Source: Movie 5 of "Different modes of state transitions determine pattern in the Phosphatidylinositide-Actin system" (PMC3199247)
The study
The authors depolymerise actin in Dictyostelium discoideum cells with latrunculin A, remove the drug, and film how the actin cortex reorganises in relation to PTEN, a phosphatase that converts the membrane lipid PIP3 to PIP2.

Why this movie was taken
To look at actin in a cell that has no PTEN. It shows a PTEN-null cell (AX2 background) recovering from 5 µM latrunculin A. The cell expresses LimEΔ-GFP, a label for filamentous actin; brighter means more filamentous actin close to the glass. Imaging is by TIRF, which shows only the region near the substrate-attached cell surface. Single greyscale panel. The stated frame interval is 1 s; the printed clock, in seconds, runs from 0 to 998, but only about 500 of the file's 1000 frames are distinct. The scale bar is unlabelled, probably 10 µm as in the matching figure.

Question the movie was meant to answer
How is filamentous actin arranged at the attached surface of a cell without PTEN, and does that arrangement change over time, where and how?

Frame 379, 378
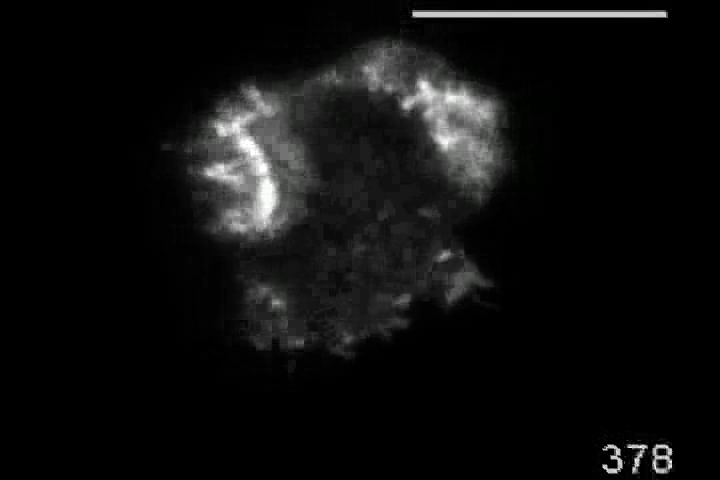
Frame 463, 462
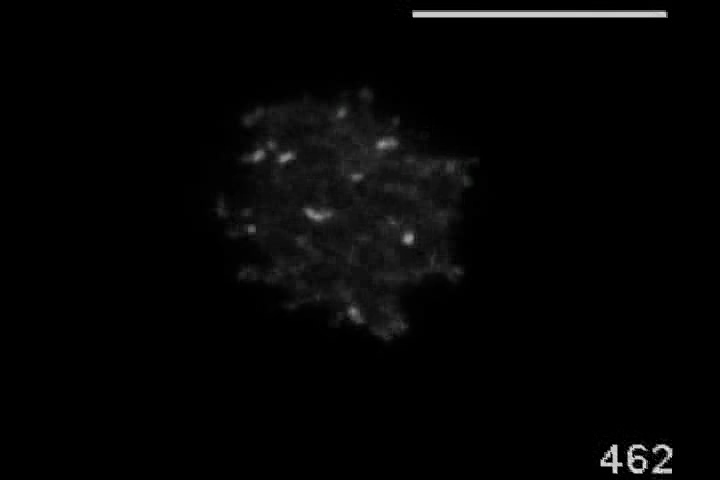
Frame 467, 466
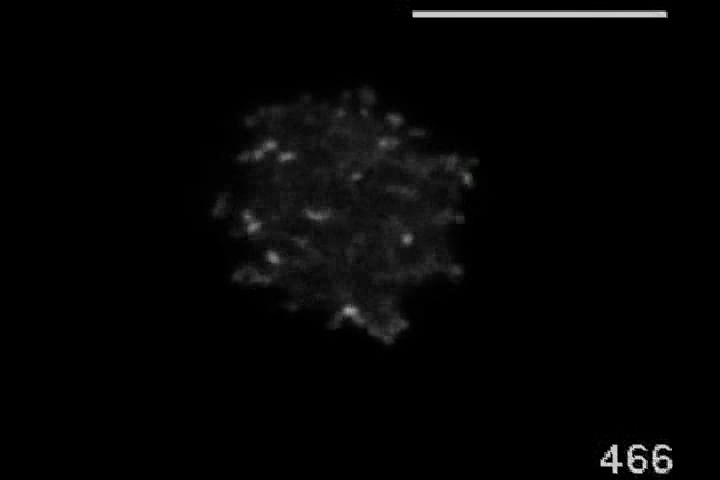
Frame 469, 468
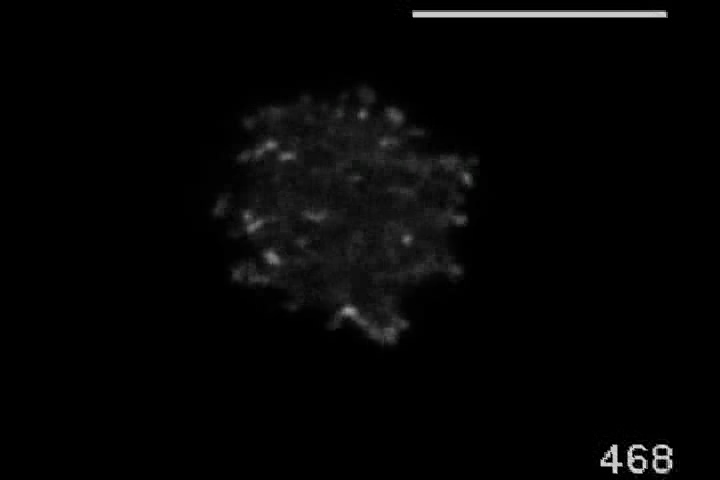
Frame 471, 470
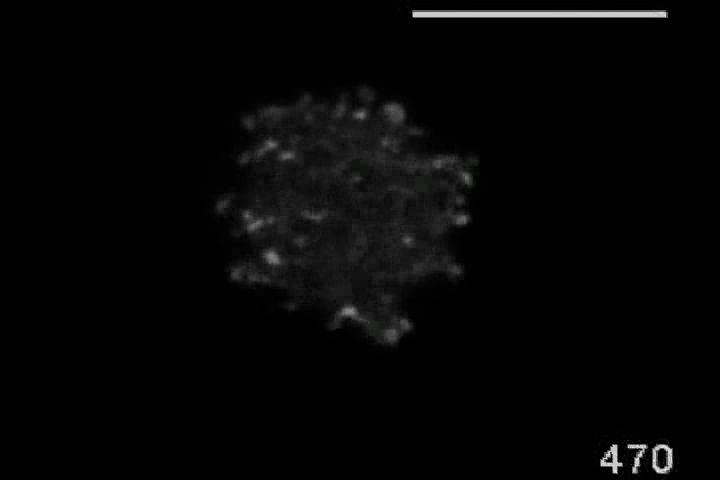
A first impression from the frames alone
The inward fronts advance into the intermediate-actin band and consume it, so they may be reversing territory borders rather than fresh ignition. Seen: at 378 s the dense arc has the smooth, looser band on its inner side. At 884 s a thin dense rim surrounds a smooth band that borders the dark centre. The rim moves inward and the band narrows until dense actin borders sparse or cleared cortex directly (about 400 s; 912-940 s). The expanding domain of 628-770 s has the opposite geometry: its looser interior lies behind the front and sparse cortex ahead. Inference: if the smooth band is what remains of a PIP3-rich territory, the inward front is that territory's border moving back over it. That would be a reversal without PTEN. The notes read it as reignition at the margin and cite reports that waves in PTEN-deficient cells expand without reversing.

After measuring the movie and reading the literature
Actin border moves back inward without PTEN
In one Dictyostelium cell lacking PTEN, an actin border that had spread to the cell edge twice brightened and moved back inward over the smooth actin zone, along roughly two thirds of the edge the second time and one third the first, a movement the paper neither describes nor plots.

Two things this movie cannot settle come first. It has only an actin label, so whether the smooth band is PIP3-rich, and what drives the front, is untested. And this is one cell: the only other PTEN-null movie (Movie 6) ends in the toroid stage and does not repeat the event.

Actin waves in recovering Dictyostelium separate an inner territory of dense actin from an external area of sparse actin, and in cells with PTEN the border can advance or retreat. Here, in both of two toroid stages, the dense border first reaches the cell margin. Then a bright rim moves inward, the smooth band ahead of it disappears, and sparse cortex is left behind.

With motion required both in the lab frame and beyond edge recession, 23 of 36 directions pass at 861-935 s and 12 of 36 at 341-411 s, against 0-1 of 36 in three control windows. Edge recession accounts for about a third of the median shift, and about half along the top; at 60-110 degrees the front moves 1.9-3.8 µm while the edge recedes 0.2-0.6 µm. Median speeds of 4.6-5.2 µm/min are near the paper's 6.5 for expansion.

Is it a closed ring? A bright rim covers 83-86% of sectors at 880-900 s, but that counts brightness. Inward motion is staggered, about half the directions at 890 s, and the rim has an opening. The earlier episode is fragmentary, as the paper says.

Reversal or fresh ignition? In the later episode the rim never disappears before the turn (minimum 72 grey levels in any sector, then 144-252), which favours reversal. Against it, brightening is staggered over about a minute, continuity is not shown in the earlier episode (minimum 26), some sectors fade without a front, and ridge shape does not discriminate. I put reversal at about 60%.

The paper reports fragmentation and extinction, and says retraction does not take a circular form. Figure 5A skips from 836 to 917 s, and 5C and 5F show expansion only. A later model takes the absence of retraction as fact. Change of direction is known for these waves. What is new is limited: a measured inward front in one cell without PTEN, which qualifies those statements. The paper's main point, loss of regular alternation, stands.

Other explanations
1. Fresh ignition at the margin sweeping inward: about 28%. For: staggered onset, strong brightening, and no shown continuity in A. Against: in B the rim is never absent and the front starts within it. Actin label alone cannot separate a re-lit border from a reversed one.
2. Margin retraction as the whole story: about 7%. For: footprint falls 166 to 118 µm2 (860-940 s) and 152 to 83 µm2 (360-410 s); about half of the shift at 260-290 deg. Against: at 60-110 deg the front moves 1.9-3.8 µm while the edge recedes 0.2-0.6 µm.
3. Extinction with no travelling front: about 3% as the whole story; true of some sectors, but it gives no ridge moving 2-4 µm.
4. Saturation, focus or compression: about 2%. Parts of the rim are near 255, so brightness is a lower bound; directions behave independently.

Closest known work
Nearest: PMC3199247 (source, opened): same movie; reports fragmentation and extinction and denies circular retraction without PTEN. New here: the measured inward front.
PMC3669376 (opened): model of PTEN-deficient waves; says they "continuously expand without retraction" and annihilate at the boundary with a transient rise in height; retraction needs imposed PTEN-like activity. The return from the margin differs from this.
PMC2851664 (opened): waves change direction and the two areas grow or shrink reciprocally; same kind of event, not shown there for PTEN-null cells.
PMC2907310 (opened): bistable model, waves as trigger fronts that change direction; the search for "PTEN" returned nothing specific.
PMC6413885 (opened): no match for PTEN, reversal or retraction.
Searches 19, 20, 25, 26, 31, 32, 34, 35 gave no other report of reversal in PTEN-null cells; this covers titles and abstracts of open papers only.

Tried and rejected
My first wording, an almost closed ring moving inward, was too wide: coverage of 0.83-0.86 counts brightness, while inward motion is 23/36 and staggered. An edge-frame detector alone gave false inward fronts (15 sectors at 631-731 s, 4 at 741-841 s), so lab-frame motion was also required; no matching outward control was run in that stricter form. Ridge asymmetry was inconclusive. Onset times gave no single lateral wave. Automatic scoring of Movie 4 failed and fixed rays gave only rough pictures. Movie 6: 1 inward sector at 801-901, 0 at 901-1001. The shrinking domain at 0-50 s is mostly fading and was not counted.

